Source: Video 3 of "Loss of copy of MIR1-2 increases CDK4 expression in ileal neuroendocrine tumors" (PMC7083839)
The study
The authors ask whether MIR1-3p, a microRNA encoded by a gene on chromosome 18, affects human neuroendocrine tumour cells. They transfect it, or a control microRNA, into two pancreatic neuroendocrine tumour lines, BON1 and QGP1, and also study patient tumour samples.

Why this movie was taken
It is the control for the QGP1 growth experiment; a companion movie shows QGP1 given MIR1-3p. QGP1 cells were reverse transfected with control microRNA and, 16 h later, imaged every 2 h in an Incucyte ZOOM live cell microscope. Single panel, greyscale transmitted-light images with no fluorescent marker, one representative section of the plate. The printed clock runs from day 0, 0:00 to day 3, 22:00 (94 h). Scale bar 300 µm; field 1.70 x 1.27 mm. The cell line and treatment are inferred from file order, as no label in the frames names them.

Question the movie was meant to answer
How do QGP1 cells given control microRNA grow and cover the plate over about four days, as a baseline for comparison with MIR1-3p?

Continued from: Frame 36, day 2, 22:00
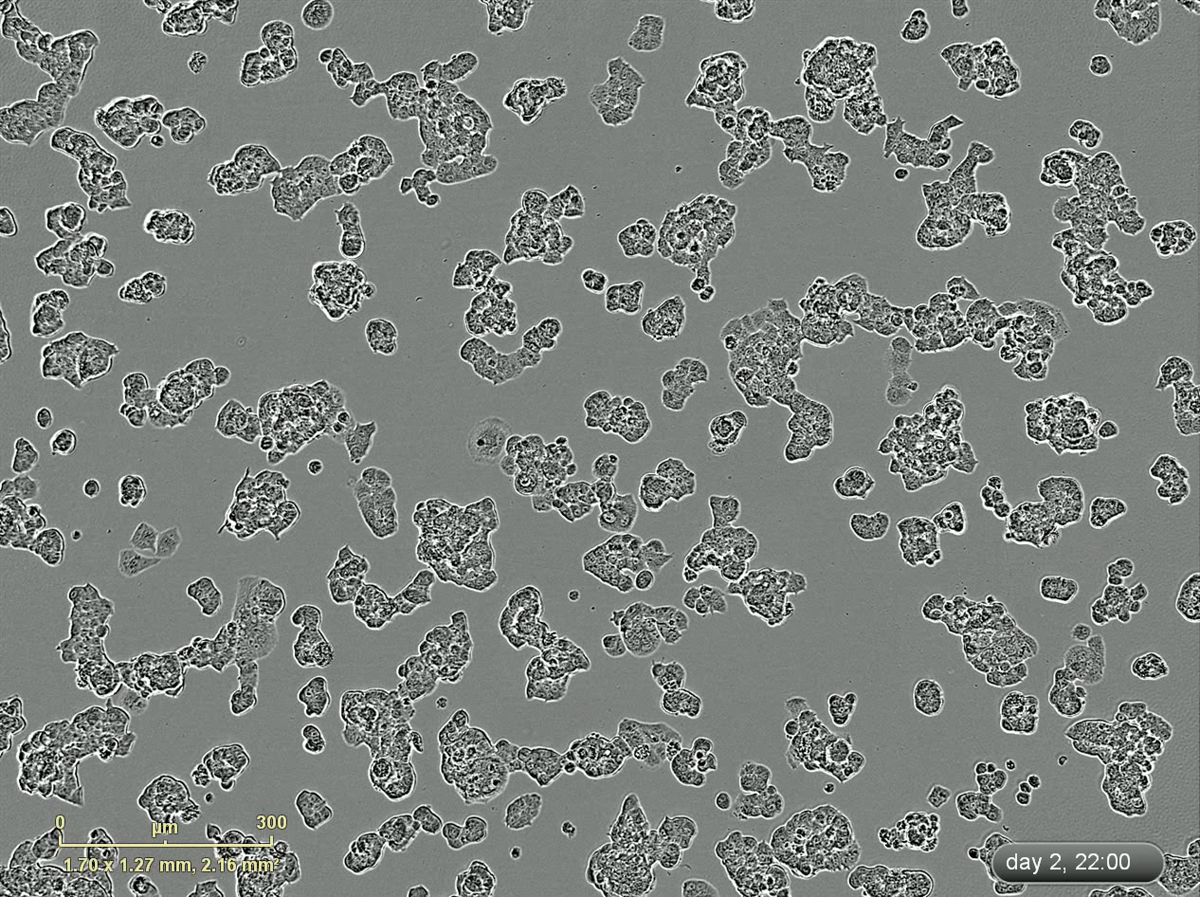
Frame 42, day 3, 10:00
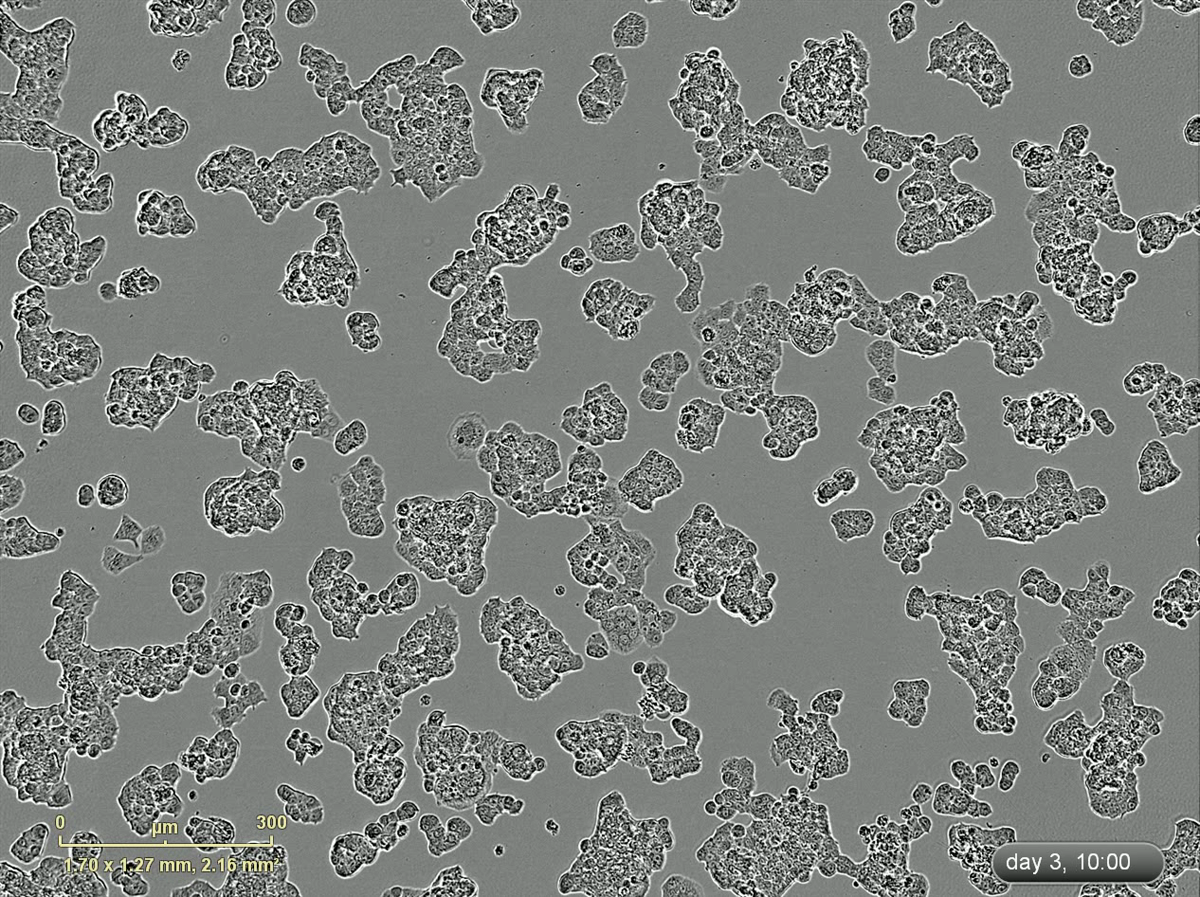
QGP1 islands are turning narrow links into broad junctions and filling their own gaps, consistent with cadherin contacts widening under actomyosin tension as division adds cells. The mid-population pair that shared a beaded waist is one wide mass by day 3, 10:00, and the C-shaped island to its lower left closes into a compact body. At lower left, the long chain reaches the large island beneath by 2:00 and then broadens that contact. Total cover rises by about a quarter over these twelve hours, so proliferation probably contributes, although individual divisions remain unresolved.

Weak links still fail: the long row along the bottom parts by 6:00, and a wedge-shaped group beside a large left-hand island rounds up, then separates. Below the chain's thin end, a hanging column flattens into an angular patch and detaches, probably as substrate grip outcompetes its junction.

The flat three-cell patch still holds three cells, suggesting a non-dividing subset. It is coming apart, however: one cell draws in to an angular body and by 8:00 keeps only narrow contacts, including a thin process, with the others, so its neighbours' adhesion is giving way while the cells stay gripped to the plastic. Open plastic remains.

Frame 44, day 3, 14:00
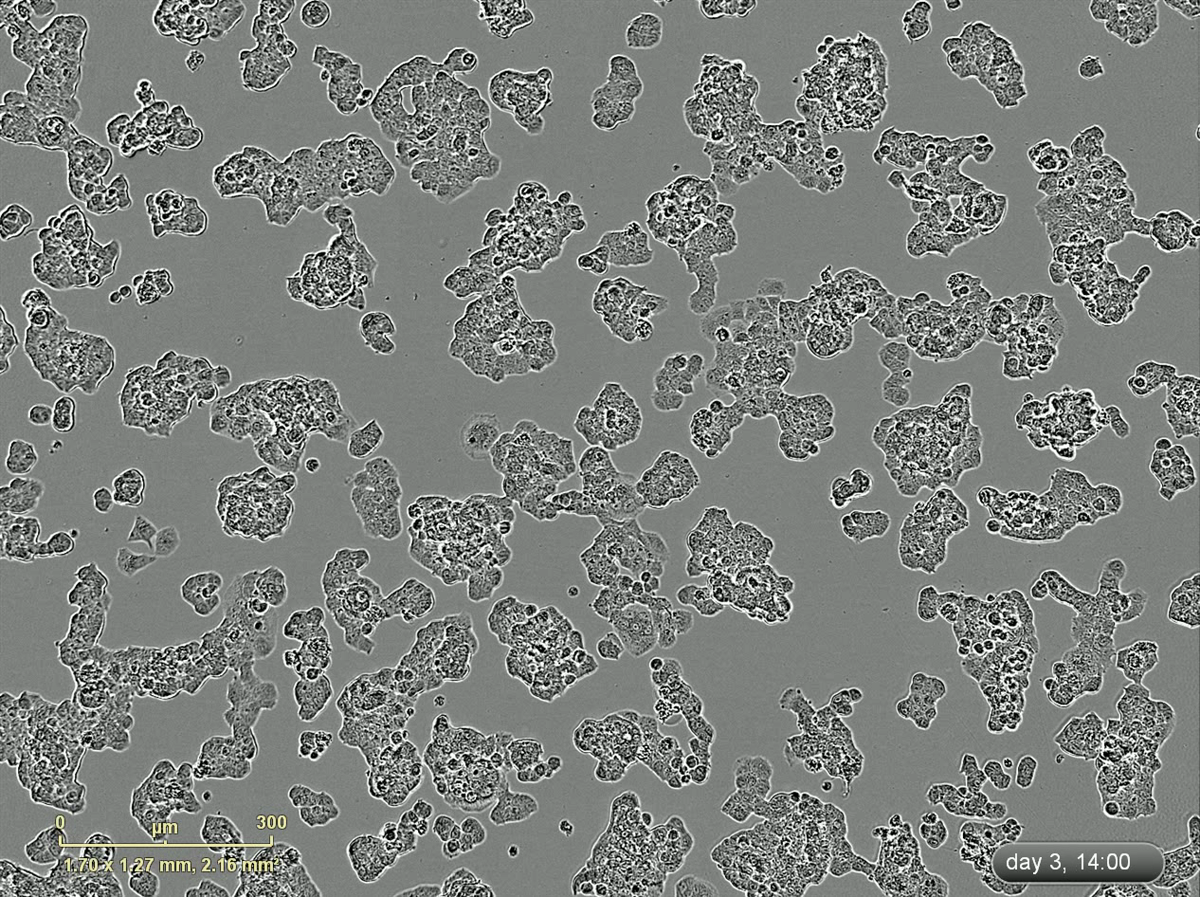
QGP1 islands are still exchanging partners, and a lost contact can be regained within hours. The angular patch I described as detached below the long chain's thin end meets the cluster beneath it by 12:00. By 14:00 it spans the gap as a continuous bridge touching the chain again, so that separation was temporary and substrate grip did not win lastingly. Flat cells probably extend actin-driven edges across open plastic, then rebuild cadherin junctions on contact. A round cluster right of mid-population likewise gains a neck to the larger island beside it, and the notched island in the upper half fills in.

Weak links still fail: the left arm of the large upper island separates from it by 14:00, probably under contractile tension.

In one flat island, bright round cells appear at the margin at 12:00 and merge back by 14:00, which would suit mitosis, although brief contraction could look similar. The three-cell patch persists, and open plastic still leaves room for growth.

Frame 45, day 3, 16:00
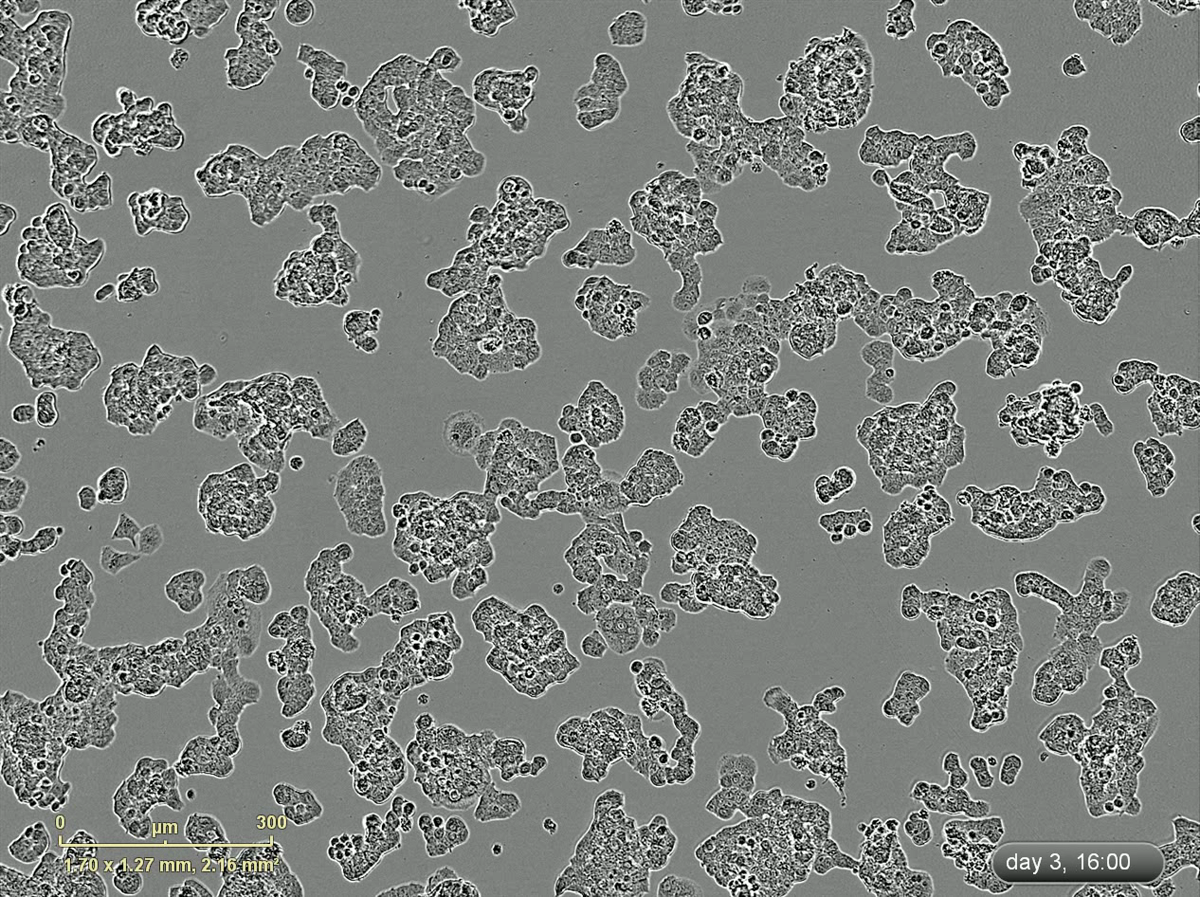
QGP1 islands keep most of their contacts over these two hours while tension reshapes the links and loose cells compact. Cover holds near 42% of the field instead of rising by a point or more as in earlier day 3 intervals, so remodelling now outweighs expansion. The regained bridge below the long chain's thin end stays continuous, but its broad patch draws in to a narrower column. This suggests that its junctions are holding against contractile pull while some substrate grip is given up. A lobe beneath the large upper-right island in that part of the population likewise pulls in to a narrower neck.

Two narrow gaps appear to close: a round island meets the leg of the arched island above it, and near the right edge a small group gains a neck to the large island below. Both fit protrusion followed by cadherin contact.

A heart-shaped doublet loses its internal cleft, and most of a knobbly quartet smooths into one body. The reverse occurs in a smooth elongated group right of mid-population, which breaks into round lobes, so rounding or division continues. The three flat cells keep their loosened arrangement, and open plastic remains.

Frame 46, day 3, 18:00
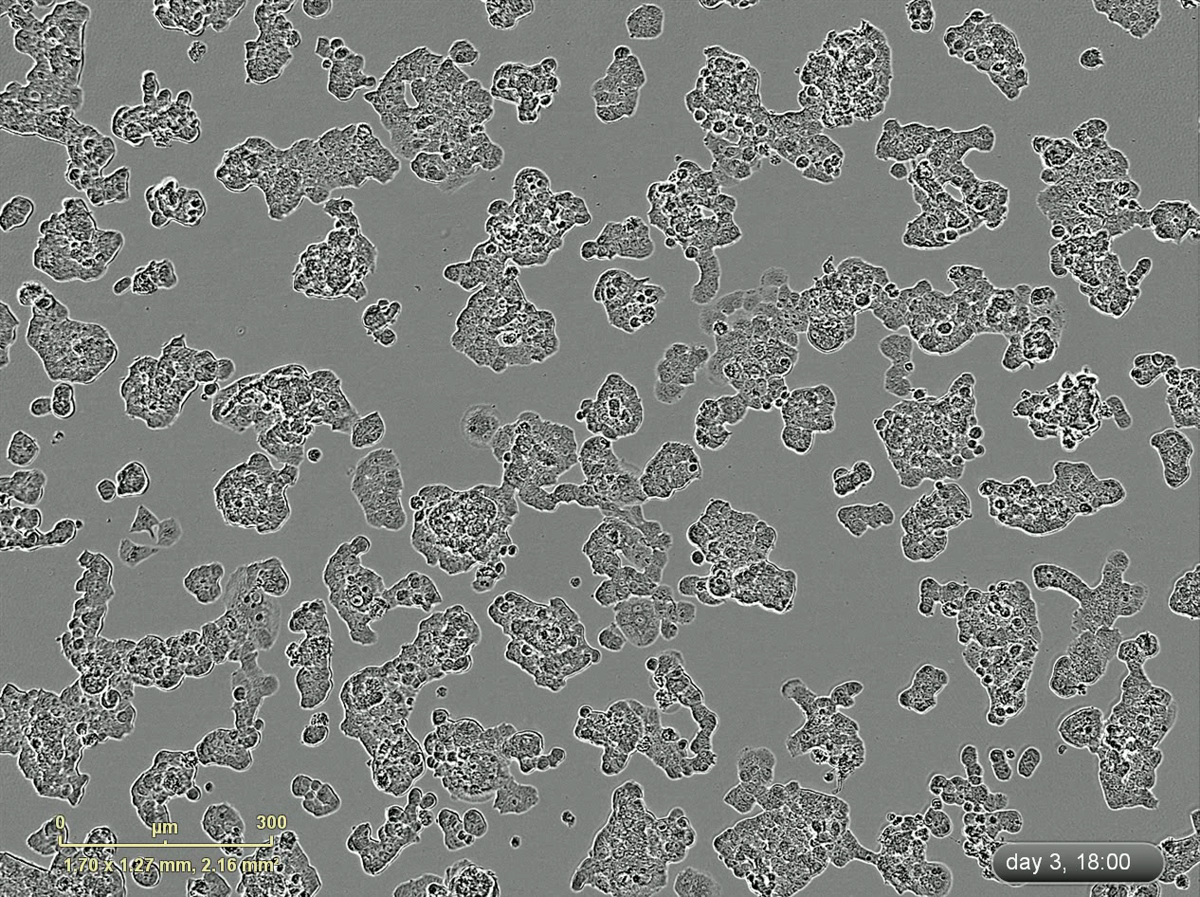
QGP1 islands have paused in gaining ground: cover stays near 42% from 14:00 through 18:00 in every part of the field, after rising by one to one and a half points every two hours earlier on day 3. Open plastic remains between islands, so lack of space is not the obvious cause. Slower division, tighter compaction or cells piling on one another could each hold cover flat. Large rounded islands are thick and coarse at the centre and thinner at the edge, which would suit stacking, but that contrast was already present and does not clearly sharpen here. If cells are stacking, covered area understates cell number.

Discrete round cells also appear within existing islands, including one in the regained bridge and one in the irregular island to its right, as expected of mitotic rounding, though no split is resolved. A small group near the bottom separates into round lobes with little added footprint, while a knobbly quartet smooths further.

The bridge narrows but remains continuous, and the round island stays against the arched island's leg, so both recent contacts hold. The three-cell patch is unchanged, and open plastic remains.

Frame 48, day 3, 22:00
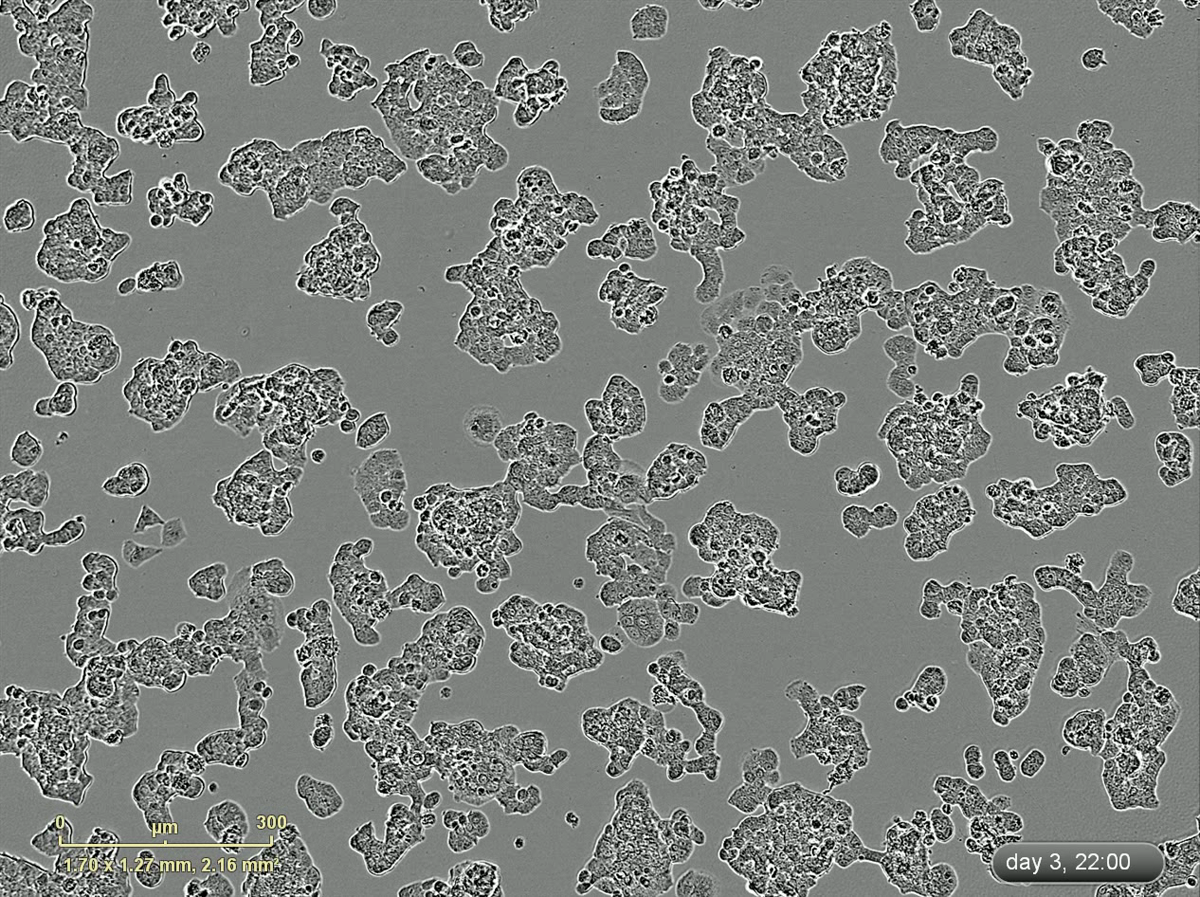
QGP1 islands are still reshaping at the end of the run, about 110 h after transfection, with links strengthening and failing at once. Below the long mid-population chain, two lobes held by small round cells merge into a smooth, forked junction by 22:00, consistent with widening cadherin contacts. Near the right edge, the branched island's lower body becomes lobed at 20:00 and rounds up away from its arms, probably under contraction; a knobbly body, perhaps an apoptotic cell, appears on one arm by 22:00.

The chain's thin right-hand fringe fills with thicker cells, and an oval left-hand island gains a thin skirt, so some spreading continues. Yet total cover is scarcely higher than at 14:00, so the eight-hour pause lasts to the end; whether division slows or cells pile up cannot be told from area.

The three flat cells remain, but the retracting one loses the thin process that joined it to the others and keeps only a corner contact. This control baseline is therefore colony enlargement to about two fifths cover, levelling off in the last hours while plastic is still free; division probably drives much of the rise, but adhesion and spreading mean cover alone cannot measure proliferation.

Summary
QGP1 cells grow here as adherent, cohesive colonies, with division, adhesion and spreading acting together. At day 0, 0:00, 16 h after transfection, they are mostly single, rounded cells or small groups. By day 1, 12:00 many have become lobed clusters and small islands, consistent with daughters staying attached after division, although neighbouring groups also visibly join. Through day 2, islands link into chains several hundred micrometres long. By day 3, 22:00 broad, lumpy colonies dominate: separate bodies have fallen from about 300 to a few dozen, with much more plastic covered.

Contacts remain dynamic throughout: narrow necks widen, stretch, break (day 2, 6:00 and 18:00) and sometimes re-form (day 3, 14:00). Groups also alternate between separate round lobes and smooth, compact outlines. Cadherin adhesion opposed by actomyosin tension, with integrin-based grip on the plastic, would explain this. QGP1 cells do express the E-cadherin gene [PMC5410243], but none of these molecules is visible here. Death is sparse: a few cells break into blebs that last many hours, some then leave their place and others stay held against neighbours. There is no sign of mass detachment.

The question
The movie answers this partly. Cover rises from roughly a tenth of the field at day 0, 0:00, through about a fifth at day 2, 0:00, to about two fifths at day 3, 14:00, then stays almost flat for the last eight hours in every part of the field although plastic is still free. The rise points to net proliferation, because joining existing cells adds no cell mass, although flattening adds some area. The late pause could mean slower division, compaction or stacking. Division rate cannot be read directly, since mitoses are unresolved at 2 h intervals and death is unlabelled. In the companion MIR1-3p movie, the same outlining rule gives about a twofold rise against nearly threefold here, and many cells look spikier and more scattered. That is one field per condition, without an untransfected culture, so it illustrates a difference rather than proving one. No label in the frames names the treatment.

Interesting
1. A flat patch stays at three cells from day 1, 4:00 to the end while neighbours enlarge. Its cells gradually lose contact: a cleft opens during day 2, and one cell retracts on day 3. They could be senescent, differentiated or polyploid. Persistence is certain; arrest is likely, its cause unknown. Track nuclei with H2B-fluorescent protein, then stain for EdU incorporation, senescence-associated β-galactosidase, chromogranin A and DNA content.

2. Islands break and regain links, most clearly near the long left-hand chain between day 3, 10:00 and 14:00. Contractile tension may compete with junction strength and help set colony size. The remodelling is clear; the mechanism is a guess. Image E-cadherin and myosin reporters every few minutes, with blebbistatin or E-cadherin knockdown.

3. A flat cell holds a bright round inclusion from day 0, 22:00 to day 1, 20:00; it then collapses within two hours to a small dense dot that is still there at the end. The course resembles entosis, in which a host digests an engulfed cell to a remnant and flattens again [PMC5624876], but a vacuole that discharged could look alike. The timing is clear; the identity is not. Mixing two differently labelled QGP1 populations with a lysosomal dye would test engulfment and digestion.

